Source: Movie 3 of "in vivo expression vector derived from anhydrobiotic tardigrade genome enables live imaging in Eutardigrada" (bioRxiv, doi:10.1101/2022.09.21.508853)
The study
The authors build plasmids carrying about 1 kbp of sequence from either side of a tardigrade gene, inject them into tardigrades, electroporate the animals and look for fluorescence. Genes used include SAHS1, which encodes a tardigrade-specific secretory protein linked to surviving drying. R. varieornatus expresses drying-related genes constitutively; H. exemplaris normally induces them when water is lost.

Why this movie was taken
It is part of the test of where the R. varieornatus SAHS1 promoter (pRvSAHS1) drives expression. Top panel: Ramazzottius varieornatus. Bottom panel: Hypsibius exemplaris. Both carry pRvSAHS1 driving mEGFP-NLS (green), a reporter of promoter activity with a nuclear localization tag meant to concentrate it in nuclei; it does not show the SAHS1 protein itself. Animals were viewed between cover glasses, and the R. varieornatus animal was put under pressure; the paper does not say whether the H. exemplaris animal was. Playback is 2x speed. No clock or scale bar is visible in the frames supplied, and the frame interval is not stated.

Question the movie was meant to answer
Where in the body is the reporter signal in each species, and how does the labelled material behave as the animal moves or is pressed?

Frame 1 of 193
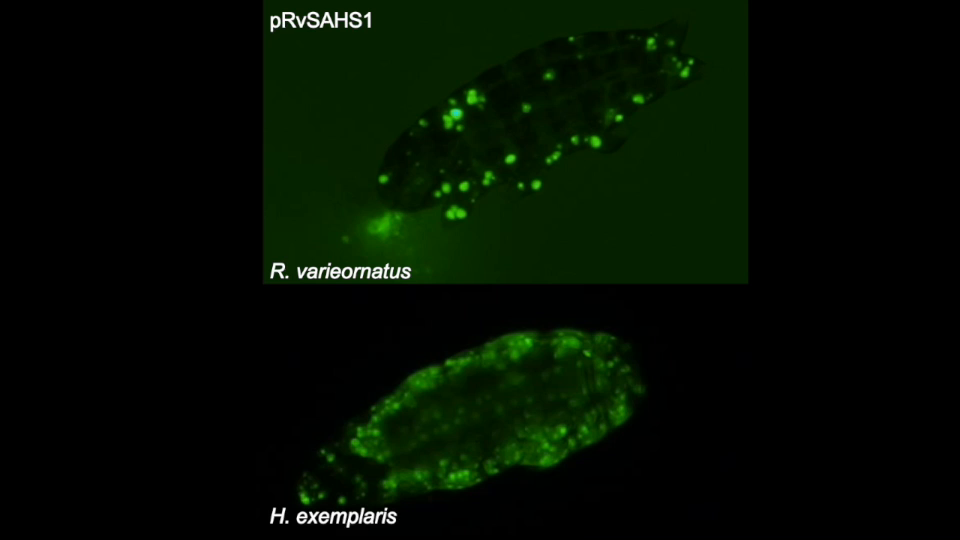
Each tardigrade is a tiny hydraulic animal: a cuticle and thin epidermis enclose a fluid-filled body cavity that holds the gut, muscles, nervous system and storage cells. Tardigrade storage cells are known to float freely or cling loosely to the body wall, holding reserves and moving with the fluid as muscles contract. The experiment asks which cells read the R. varieornatus SAHS1 promoter, and pressing or movement helps tell loose cells from anchored epidermis or muscle.

In R. varieornatus, the reporter marks scattered, separate round bodies, singly or in small clusters, along the flanks, in the leg bases and at the hind end, while most of the body stays dark. This patchiness fits storage cells, perhaps only those that took up plasmid, though a still image cannot show whether they are free. The diffuse glow just outside the presumed head end could be leaked material or something unrelated.

In H. exemplaris, the signal is far denser, forming lobed, granular masses along both flanks around a darker midline that is probably gut, with separate spots in the presumed head. So the foreign promoter appears active here too, although autofluorescence cannot be excluded. Nuclear confinement is not resolved: bright points sit within a dimmer haze.

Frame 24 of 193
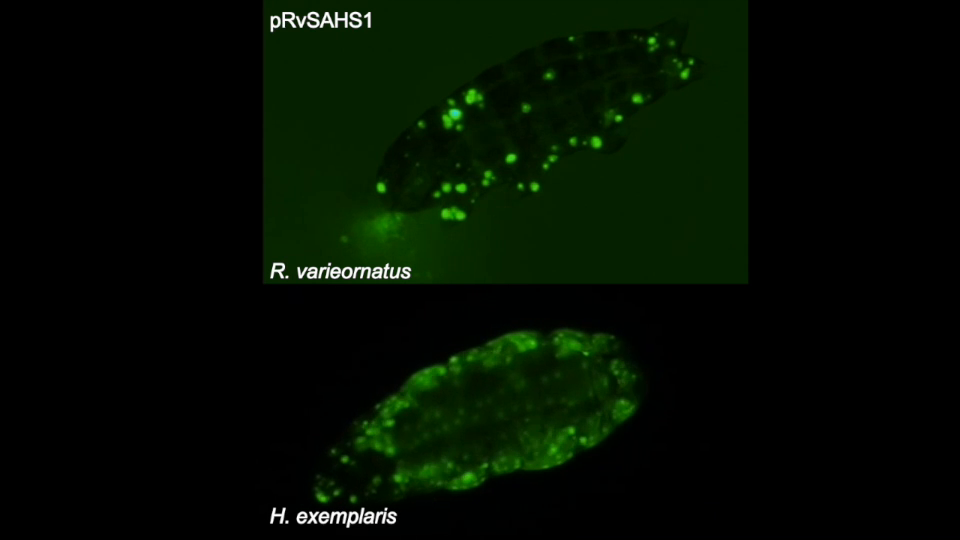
The R. varieornatus animal holds its outline almost still, yet some labelled bodies move within it. The one nearest the presumed head end slides along the body wall, the cluster in the front leg spreads slightly, and a small group near a middle leg rearranges, while several mid-trunk bodies stay put. Such unequal movement favours loosely held storage cells carried by cavity fluid over a fixed epidermal sheet, although local muscle pull could contribute. The glow outside fades and spreads, as expected if leaked material is dispersing.

H. exemplaris is actively contracting: the rear end first pushes out, then rounds up, and late in the interval the head draws back toward the trunk. Muscle shortening probably displaces cavity fluid, so the flank masses bulge between deeper folds. The head spots travel together, keeping their spacing, which suggests attachment there or simply too little flow to separate them. Faint, fairly evenly spaced spots over the midline may be nuclei of epidermis or gut, so labelling may not be limited to storage cells.

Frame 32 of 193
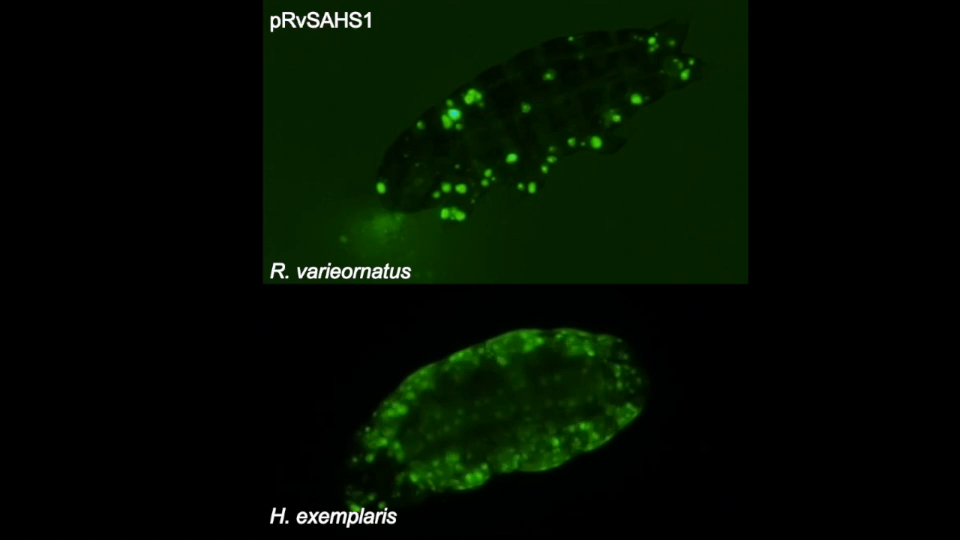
H. exemplaris keeps pulling its head into the trunk, steadily over the interval, while the rear end barely moves, so the body shortens from the front. Retractor-like body-wall muscles are probably shortening and pushing cavity fluid back into the trunk. In keeping with that, the deep notch on one rear flank flattens and that flank rounds out smoothly, although a fold persists on the opposite side. The labelled masses deform with this, and parts of the front and far flank spread inward as distinct granules, as soft, loosely packed storage cells might; a focus shift could also make them look more granular. The head spots move back largely as a group, and the midline spots keep their rough spacing, so neither behaves like freely circulating cells.

In R. varieornatus, only small shifts occur, mainly in bodies at the middle leg bases, where one leg's outline also changes. Leg muscle or local pressure could explain these as easily as fluid flow.

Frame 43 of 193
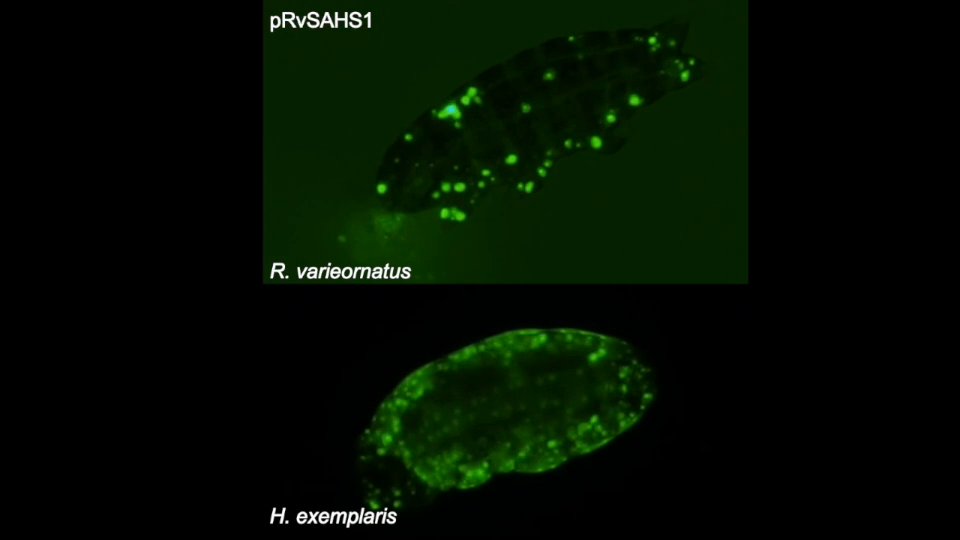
H. exemplaris now shows its hydraulic coupling more clearly: the head pulls further into the trunk while the rear end, almost still before, pushes outward. Fluid displaced by the retracting front probably inflates the back of the body, and the far flank stretches into a smooth curve as its remaining indentations flatten. The labelled masses follow that redistribution. Toward the rear they thin and open into separate granules and small clumps with dark gaps between them, as loosely packed storage cells should when the cavity widens, though a focus change could add to this. The rows of midline spots keep their spacing, again fitting nuclei in an anchored sheet.

In R. varieornatus, one labelled body along the flank slides toward the presumed head while the neighbouring clusters regroup, one compacting and the other pulling apart, and mid-trunk bodies hardly move. With the body outline nearly fixed, this strengthens the case for some mobile, cavity-borne cells. The glow outside keeps fading.

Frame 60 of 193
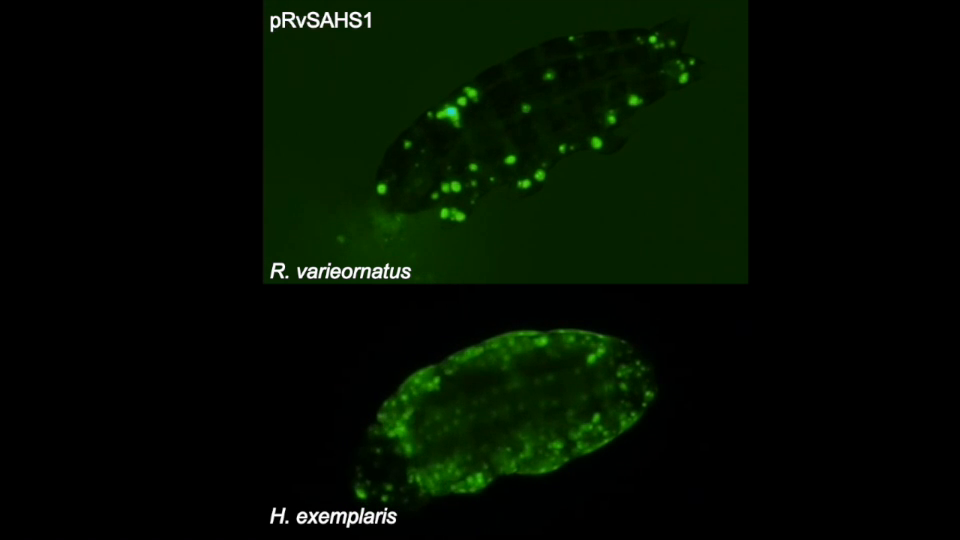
H. exemplaris stops drawing its head in and, after a nearly still start, swings it toward the far flank and partly outward again. The shoulder on that side pulls back and folds reappear along the flank that had just stretched smooth, while the rear end stays almost fixed. Longitudinal muscles on one side are probably shortening to bend the front, with cavity fluid moving locally. The labelled mass at that shoulder is pushed inward and packed into a brighter, clumped band, as soft storage cells would be, although overlap in depth could also raise the signal. The head spots shift together and the midline rows keep their spacing, so both again look anchored.

In R. varieornatus, several labelled bodies near the leg bases creep toward the presumed head: one leaves its small group and the string at a middle leg gathers into a tighter pair. Mid-trunk bodies remain fixed, so mobility differs among labelled bodies; some may be attached or pinned by the pressure.

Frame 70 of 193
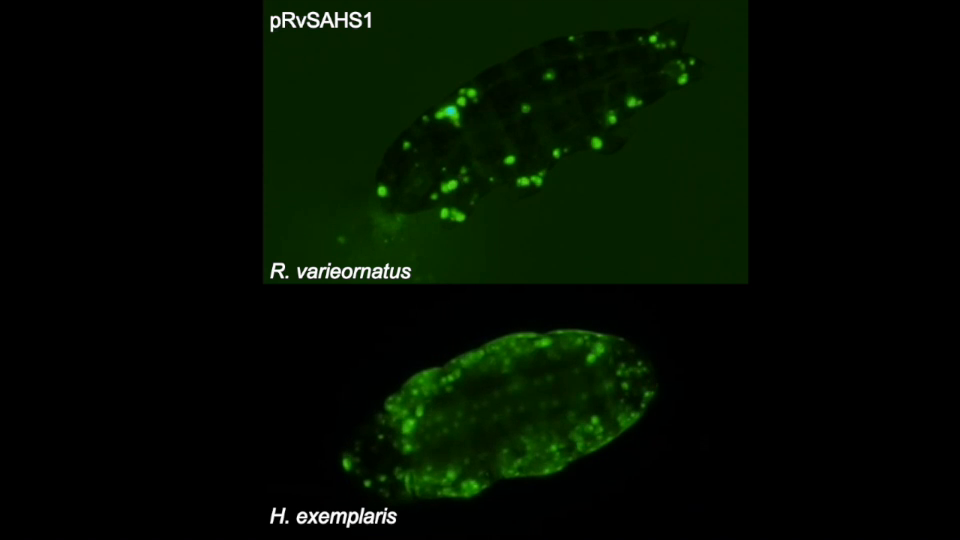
H. exemplaris keeps swinging its head toward the far flank at a fairly steady pace, while the rear end hardly moves. The bend is asymmetric: the far shoulder is drawn back and folded, while the near front flank lengthens and its notch with the next lobe deepens. The head tip gains no length along the trunk axis, so this is mainly bending: longitudinal muscles on the far side are probably shortening as the opposite side yields, with little sign that cavity fluid is pushing the head out. At the far shoulder, the packed labelled band separates into a few larger granules that shift against one another, again fitting soft storage cells, though changing depth could help reveal them. Head spots move largely as a group, and the midline rows keep their spacing.

In R. varieornatus, small bodies on both flanks creep headward, the pair near the front leg closes up and the middle-leg cluster tightens. With mid-trunk bodies and the outline nearly fixed, this shared direction favours weak cavity flow, perhaps driven by pressure, over one leg's muscle pull.

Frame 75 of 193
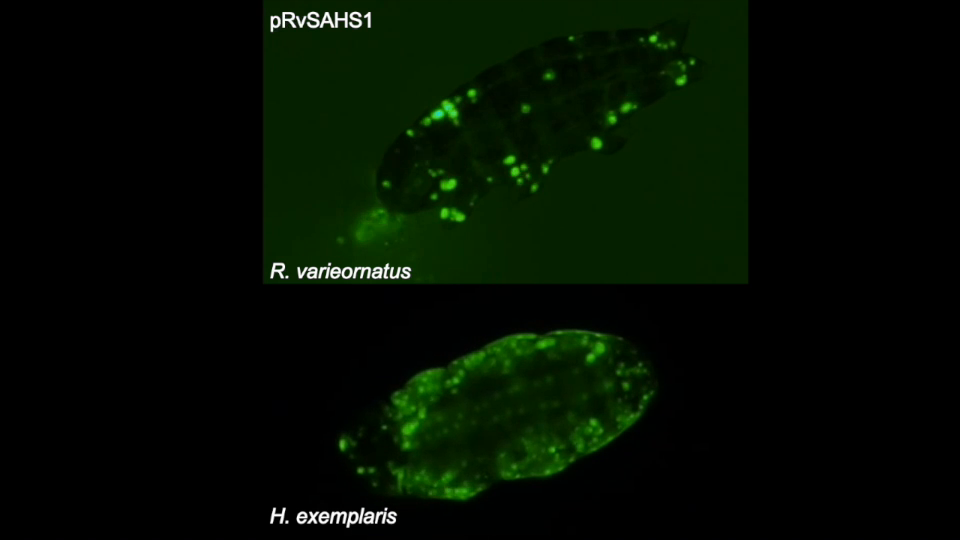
In R. varieornatus, pressure probably forces a labelled cell out of the body. The body waiting at the presumed head end vanishes between one frame and the next, just as a bright, bent streak appears immediately outside; the streak then swells into a fading cloud. A soft cell squeezed through a narrow opening and ruptured would release its reporter this way, though the opening could be a tear or the mouth. The earlier glow there was therefore probably residue from a similar leak.

An outlet also explains the headward drift. The next flank body creeps forward, then abruptly jumps toward the vacated place; small bodies near the front leg shift headward too, and the middle-leg cluster breaks apart into the trunk. Mid-trunk bodies stay fixed, so cavity flow apparently carries loose storage cells past attached or trapped ones.

H. exemplaris simply continues swinging its head toward the far flank, with that shoulder drawn back and no visible leak.

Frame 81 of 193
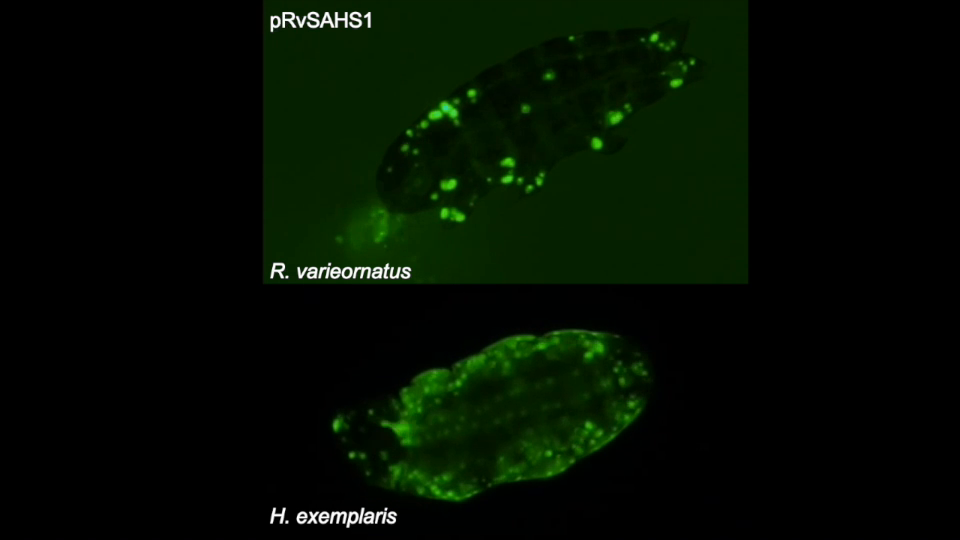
In R. varieornatus, a second labelled cell is apparently expelled, so the leak looks repeatable. The body at the head end creeps to the outlet, then disappears just as a bright bent streak appears outside and breaks into a granular, hazy cloud. It was dimmer than the first and adds only about a fifth as much signal outside, as expected if the body itself is the source. Meanwhile two small bodies cross the animal: they leave the front-leg side, jump behind the head and come to rest just ahead of the file on the opposite flank. Anchored epidermis or muscle could hardly travel this way, so these are probably free storage cells drawn by fluid flowing toward the outlet. Bodies near the hind leg gather together, while mid-trunk ones stay fixed.

H. exemplaris keeps swinging its head toward the far flank without lengthening along the trunk axis, and the rear edge barely moves, so bending rather than whole-body fluid transfer dominates. Late in the interval the packed labelled band at the neck is drawn into a forward-pointing tongue, as soft storage cells squeezed on the shortened side would be, though attachment to the moving head could also stretch it. The midline rows keep their spacing.

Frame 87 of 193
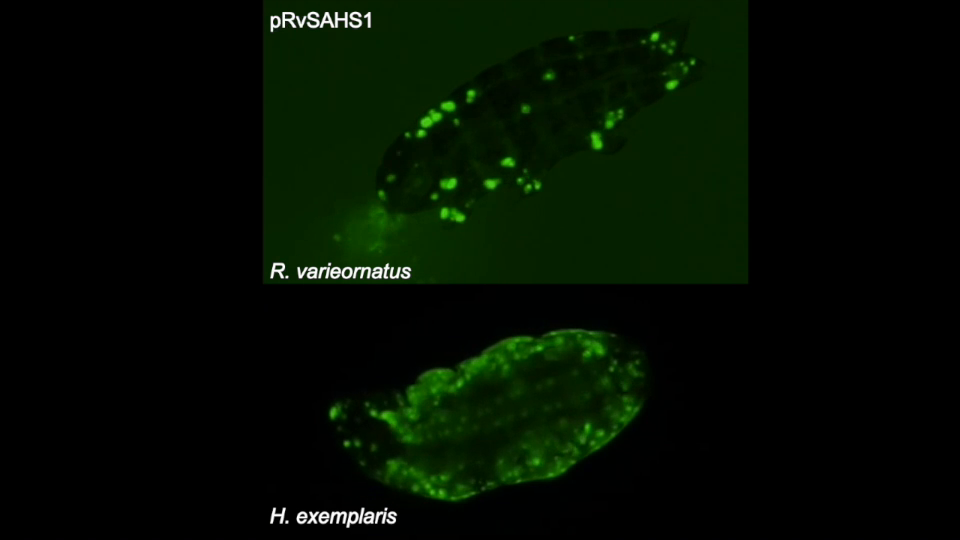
In R. varieornatus, cavity fluid is probably carrying a queue of loose storage cells toward the outlet, with no new streak of expelled material outside. The packed cluster on the front flank creeps at first, then unpacks into a headward file. Ahead of it, the two small bodies that crossed the animal slip around the head margin, most abruptly midway through the interval, and one now sits where the earlier cells waited before disappearing. A fainter body ahead of them also vanishes near the outlet, but nothing outside shows whether it left. On the other flank, a middle-leg body slides headward away from its stationary partner, and the hind-leg cluster breaks apart. The pair near the front leg and the mid-trunk bodies stay put. Because the flank cluster was packed and slow before it came apart, stillness alone does not prove attachment; crowding or pressure may hold some cells temporarily. Outside, the cloud keeps dispersing.

H. exemplaris continues swinging its head toward the far flank as that shoulder draws back. The labelled tongue at the neck advances slightly faster than the head spots, which favours fluid pushing soft cells forward over simple towing by the head.

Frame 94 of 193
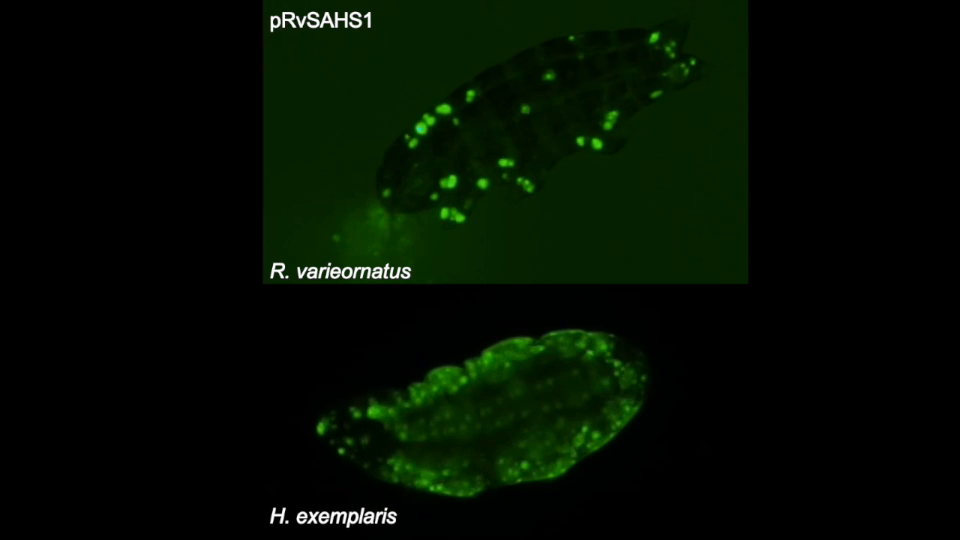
In R. varieornatus, pressure apparently expels a third, smaller labelled cell. The body at the outlet disappears midway through the interval as a faint bent streak appears in the cloud outside, and the next body soon slides into the vacated place. The flank file behind creeps headward too, as a queue advancing each time the outlet clears should. The drift now reaches the rear: one body leaves the hind end along the flank, and the tight pair at the hind leg separates, one member moving headward. Mid-trunk bodies still hold their places, so cavity-wide flow probably carries loose storage cells past anchored or trapped ones.

H. exemplaris pauses briefly, then reverses its bend, swinging the head back toward the midline while extending it. The far shoulder lengthens and a notch deepens on the near flank, suggesting that near-side muscles now shorten as the far side relaxes. The labelled tongue advances and contracts into a compact clump, fitting deformable cells, while the midline rows keep their spacing.

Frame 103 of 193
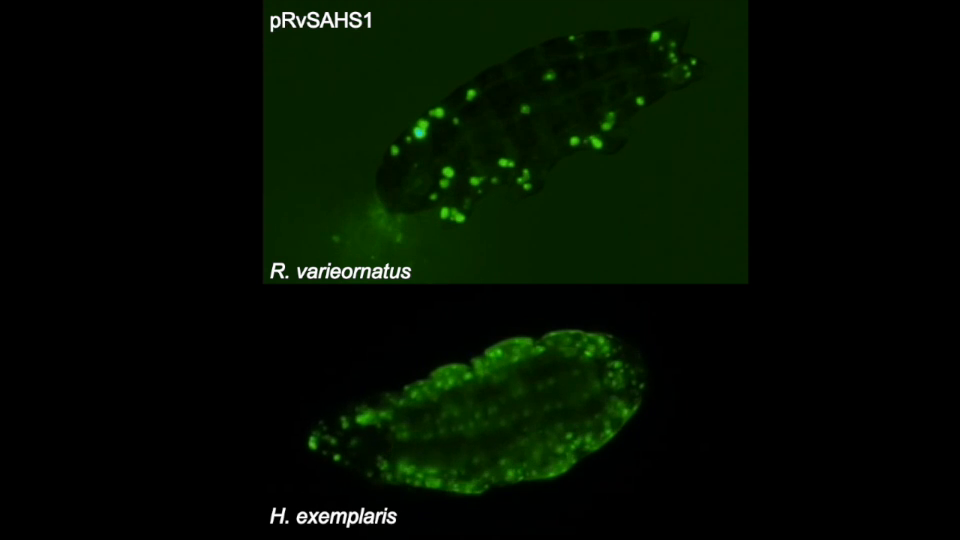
In R. varieornatus, cavity pressure probably drives out a fourth labelled cell: the body at the outlet disappears as a small bright patch appears just outside and then breaks up. A much fainter body follows close behind and vanishes one frame later, after which the waiting place stays empty. The next body detaches from the flank file and slides about a third of the way there, then stops with clear space ahead, while those behind pack together. Crowding cannot explain why this leading cell stops; it may have lodged against the wall, or the flow may be weakening. Further back, the hind-flank body continues headward and a hind-leg body creeps the same way. The pair near the front leg, which had stayed put, now separates, so it was probably held temporarily rather than anchored. Mid-trunk bodies remain fixed.

H. exemplaris keeps extending its head while swinging it back toward the midline. The far shoulder straightens and the near-flank notch now shallows too, favouring fluid-driven lengthening over near-side contraction alone. The labelled neck clump stretches forward with the head, while the midline rows keep their spacing.

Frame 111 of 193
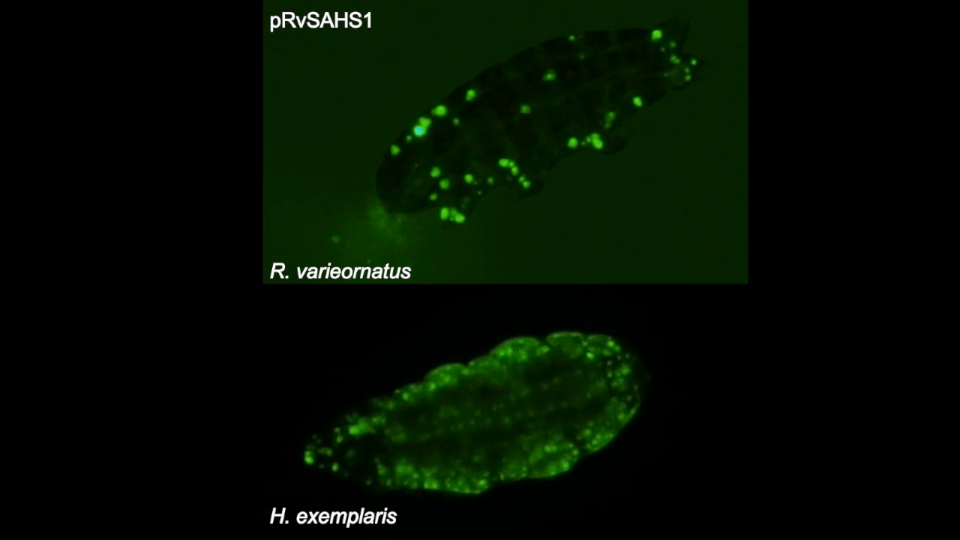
In R. varieornatus, loose storage cells keep drifting headward on one flank, but none is visibly expelled: the leading body on the opposite flank stays where it stopped and the file behind it hardly moves, so the queue has stalled. Meanwhile the outside cloud thins, as expected without fresh release. On the flank with the visible legs, one of the separating pair behind the front leg slides headward while its partner stays, and the next trunk body follows more slowly. At the middle leg, the cluster opens into a chain leading from the leg base into the trunk, so the leg cavity probably acts as a side pocket that flow can empty. A body near the hind leg instead slips into the group there, so local currents or pressure also matter. Mid-trunk bodies remain fixed.

H. exemplaris swings its head farther toward the near flank and extends it slightly. The rear draws in and folds on both flanks, favouring hind-body contraction that pushes fluid forward. The neck clump shifts with the head, and the midline rows keep their spacing.

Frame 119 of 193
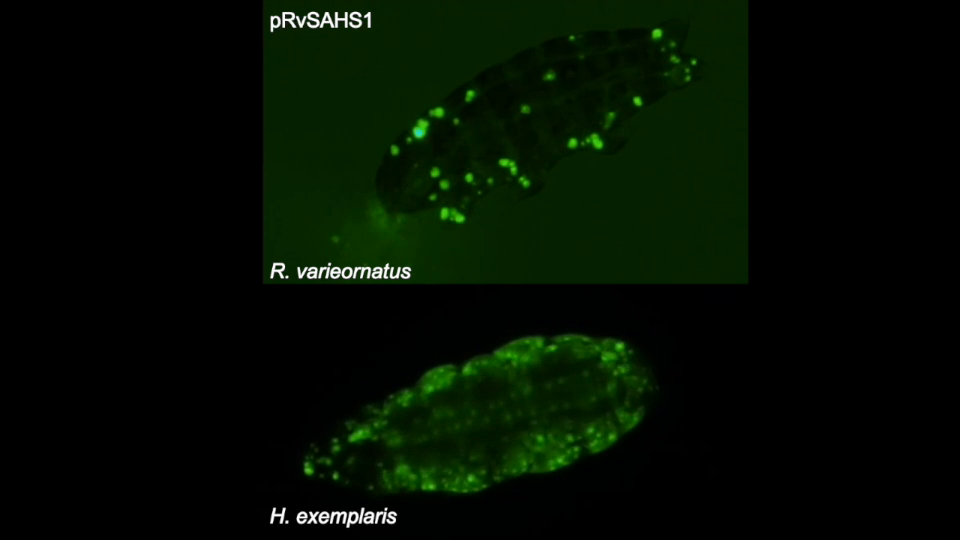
H. exemplaris now pushes its rear outward again, reversing the draw-in of the last interval. The rear is almost still at first, then the margin extends and its labelled band rearranges. Granules crowd into a brighter group at the far rear corner, and a dark gap opens in the band beside it. Hind-body muscles have probably relaxed, letting cavity fluid refill the rear and spread soft storage cells apart, although extending hind legs or a change in depth could also contribute. The deep notch on the near rear flank becomes shallower. The head swings slightly farther toward the near flank and hardly lengthens, so fluid no longer seems to be driving it outward. The midline rows keep their spacing.

R. varieornatus shows no new expulsion: the leading flank cell stays put, the cells behind it shift only slightly, and the outside cloud thins further. The leading cell still has clear space between it and the outlet, so weaker flow, or that cell lodging against the wall, explains the stall better than crowding ahead.

